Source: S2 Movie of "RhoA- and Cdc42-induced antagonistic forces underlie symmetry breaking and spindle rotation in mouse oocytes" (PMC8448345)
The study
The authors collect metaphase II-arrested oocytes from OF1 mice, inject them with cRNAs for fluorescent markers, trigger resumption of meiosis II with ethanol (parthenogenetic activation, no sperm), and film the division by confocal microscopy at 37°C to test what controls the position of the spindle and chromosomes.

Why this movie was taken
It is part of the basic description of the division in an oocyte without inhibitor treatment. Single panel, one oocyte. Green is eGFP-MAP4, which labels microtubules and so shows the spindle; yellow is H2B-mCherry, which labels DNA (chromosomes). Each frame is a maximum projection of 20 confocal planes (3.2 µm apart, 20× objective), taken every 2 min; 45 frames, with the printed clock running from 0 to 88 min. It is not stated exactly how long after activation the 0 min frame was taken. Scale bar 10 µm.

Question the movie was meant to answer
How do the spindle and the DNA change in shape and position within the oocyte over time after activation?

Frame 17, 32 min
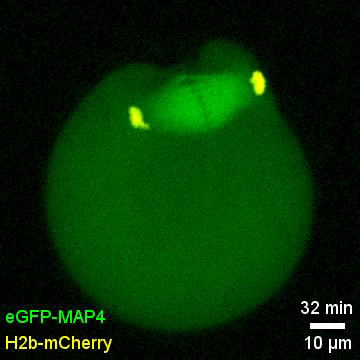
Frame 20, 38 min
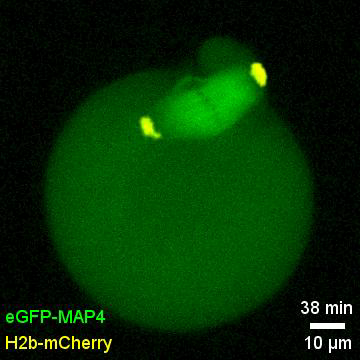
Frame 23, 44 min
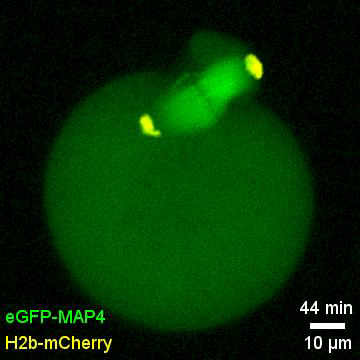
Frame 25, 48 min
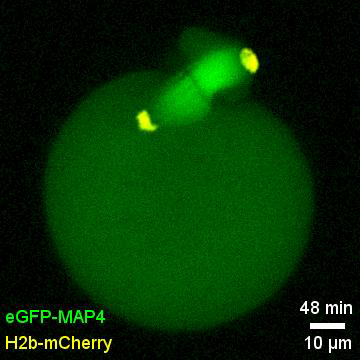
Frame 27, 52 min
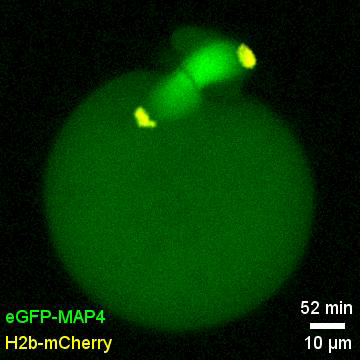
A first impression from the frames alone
The second-side furrow seems to start near the expelled chromatids and sweep along the outer half-spindle to the midzone. Frames: at about 36-38 min the new indentation lies below the expelled set, well over 10 µm from the deep end of the midzone. Over the next 8-12 min the fold moves inward and toward the midzone, and by 48-52 min it meets it. The outer half-spindle narrows and brightens in MAP4 during this passage, before the inner half narrows. A ring simply extending sideways from the first furrow would be expected to appear at the midzone. Inference: the fold may form at the edge of the chromatin-induced cortical domain and then be captured by midzone signalling, or the bulge may passively fold as it is extruded.

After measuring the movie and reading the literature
Outer polar-body fold deepens from the bulge's shoulder
In one filmed mouse egg, the far side of the second polar body's neck deepened from a shallow shoulder that was visible about 20 minutes earlier, and swung inward along the outer half of the spindle toward its middle while keeping a roughly constant distance from the expelled chromosomes.

What is not tested comes first: no RhoA or myosin was filmed with this fold, and everything about the spindle rests on one oocyte.

When a mouse egg sheds its second polar body, the first furrow cuts in over the spindle middle, and the neck is closed later from the far side. The first reader proposed that this second furrow starts near the expelled chromatids and sweeps along the outer half-spindle.

The deepening and the movement are real. The concavity grew from about 1 µm at 30 min to 8.6 µm at 52 min. Between 38 and 52 min it moved 5.5-7.6 µm along the spindle, depending on threshold, while the spindle turned only 5 degrees. The outer half-spindle narrowed and brightened in MAP4 before the inner half.

Two parts need correcting. A shallow outer concavity was present in 10 of 10 frames from 14 to 32 min, so the fold did not begin at 36 min. And from 36 to 66 min it kept 9-11 µm from the expelled set at threshold 40, or about 12-14 µm with a stricter outline. It swings round the chromatids rather than leaving them. Its arrival at the midzone is not shown: it remained 5-10 µm outside at 48-52 min.

Elsewhere the support is mixed. An early shoulder is seen in 4 of 5 uninhibited oocytes, weakly in S8 and not clearly in the S7 control. Distance is roughly constant in 2 of 2 measured; by eye it drifts in S1. With PLK1 blocked, 2 of 2 oocytes form base concavities that never close, but late. One Cdc42T17N oocyte lacks the early shoulder yet still folds beside its chromatids.

The paper puts the myosin-II peak 13.5 ± 1.8 µm from each cluster. Only the strictest outline matches; the other two, and the early shoulder at 5-11 µm, fall short. It also shows a RhoA hemi-ring closing after rotation. I infer a chromatin-set shoulder followed by RhoA-driven closure at about 0.5; a passive crease or plain hemi-ring extension remain possible.

The nearest known result is PMC3179692, which already describes one-sided furrowing becoming two-sided at the cap's shoulder. Worm rings also form beyond the outer pole (PMC7571700). What is left is the early shoulder, the fold's path at fixed distance, and outer-first narrowing: a modest extension.

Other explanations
A. Passive neck: the extruding cap rounds up and creases at about a bulge radius from the DNA. FOR: constant distance; late crease in Cdc42T17N; late rounding in Bi-2536. AGAINST: outer shoulder before extrusion; outer spindle compressed, though a closing hemi-ring could do that anyway. About 0.2. 

B. One midzone hemi-ring extending sideways, seen in projection. FOR: fixed RhoA hemi-ring between the bulges, closing after rotation; dark arc from first furrow to outer shoulder in S1. AGAINST: Bi-2536 base concavities without it. About 0.15 as sole cause; likely part of step 2. 

C. First reader's version: a new fold near the chromatids that travels to the midzone and is captured. FOR: it does move along the outer half-spindle at 38-52 min while the spindle turns only 5 degrees. AGAINST: shoulder seen from 14 min and distance to the DNA kept. Cap-edge origin overlaps with my reading; capture is untested. About 0.12 as stated. 

D. Segmentation or display artefact. AGAINST: same trend at 3 thresholds, and folds in brightfield and F-actin. About 0.03.

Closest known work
Nearest: PMC3179692 (opened, passages), mouse eggs 2011: the midzone makes a unilateral furrow, then after rotation 'bilateral furrows at the shoulder of the protruding cap'; actin cap and myosin ring described. Same: one-sided then two-sided furrowing, with the shoulder as site. Left as new: timing of the far-side fold from an earlier shoulder, its distance from DNA, its path, and outer-first narrowing. 

PMC8448345 (source, opened in passages): hemi-ring closure and myosin ring distance. 

PMC7571700 (opened, passages), C. elegans: ring forms distal to the outer spindle pole and ingresses past it and one chromosome set before constricting midway. Same: begins beyond the outer chromosomes, ends near the spindle middle. Differs: worm, perpendicular spindle, whole ring. 

PMC7341875 (opened, passages), mouse oocytes: base ingression matches the midzone in controls, lies nearer the leading pole after Nampt depletion. Differs: protrusion led by a migrating spindle rather than a rotating one. 

The spindle-rotation paper cited as ref 32 was not found in the open search and not read.

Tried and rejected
My first account, that the sweep is mostly the spindle turning, is withdrawn: the angle goes from 26 to 31 degrees at 38-52 min while the fold moves 5.5-7.6 µm along the spindle. Turning matters only earlier (3 to 26 degrees, 20-38 min). 

The F-actin cap edge in S8 could not be located reliably by an intensity rule (distances of 0.3 to 15 µm from the fold at threshold 45), so it is not used. MAP4 after about 48 min is near saturation. Straight-axis half-widths fail after 54 min. Hull depth after 66 min jumps as bulge cytoplasm covers the neck. S1 and S10 distances were read by eye on a grid. Bi-2536 concavities were viewed, not measured. One call was left, so Bi-2536 depths and Fig 6 were not added.

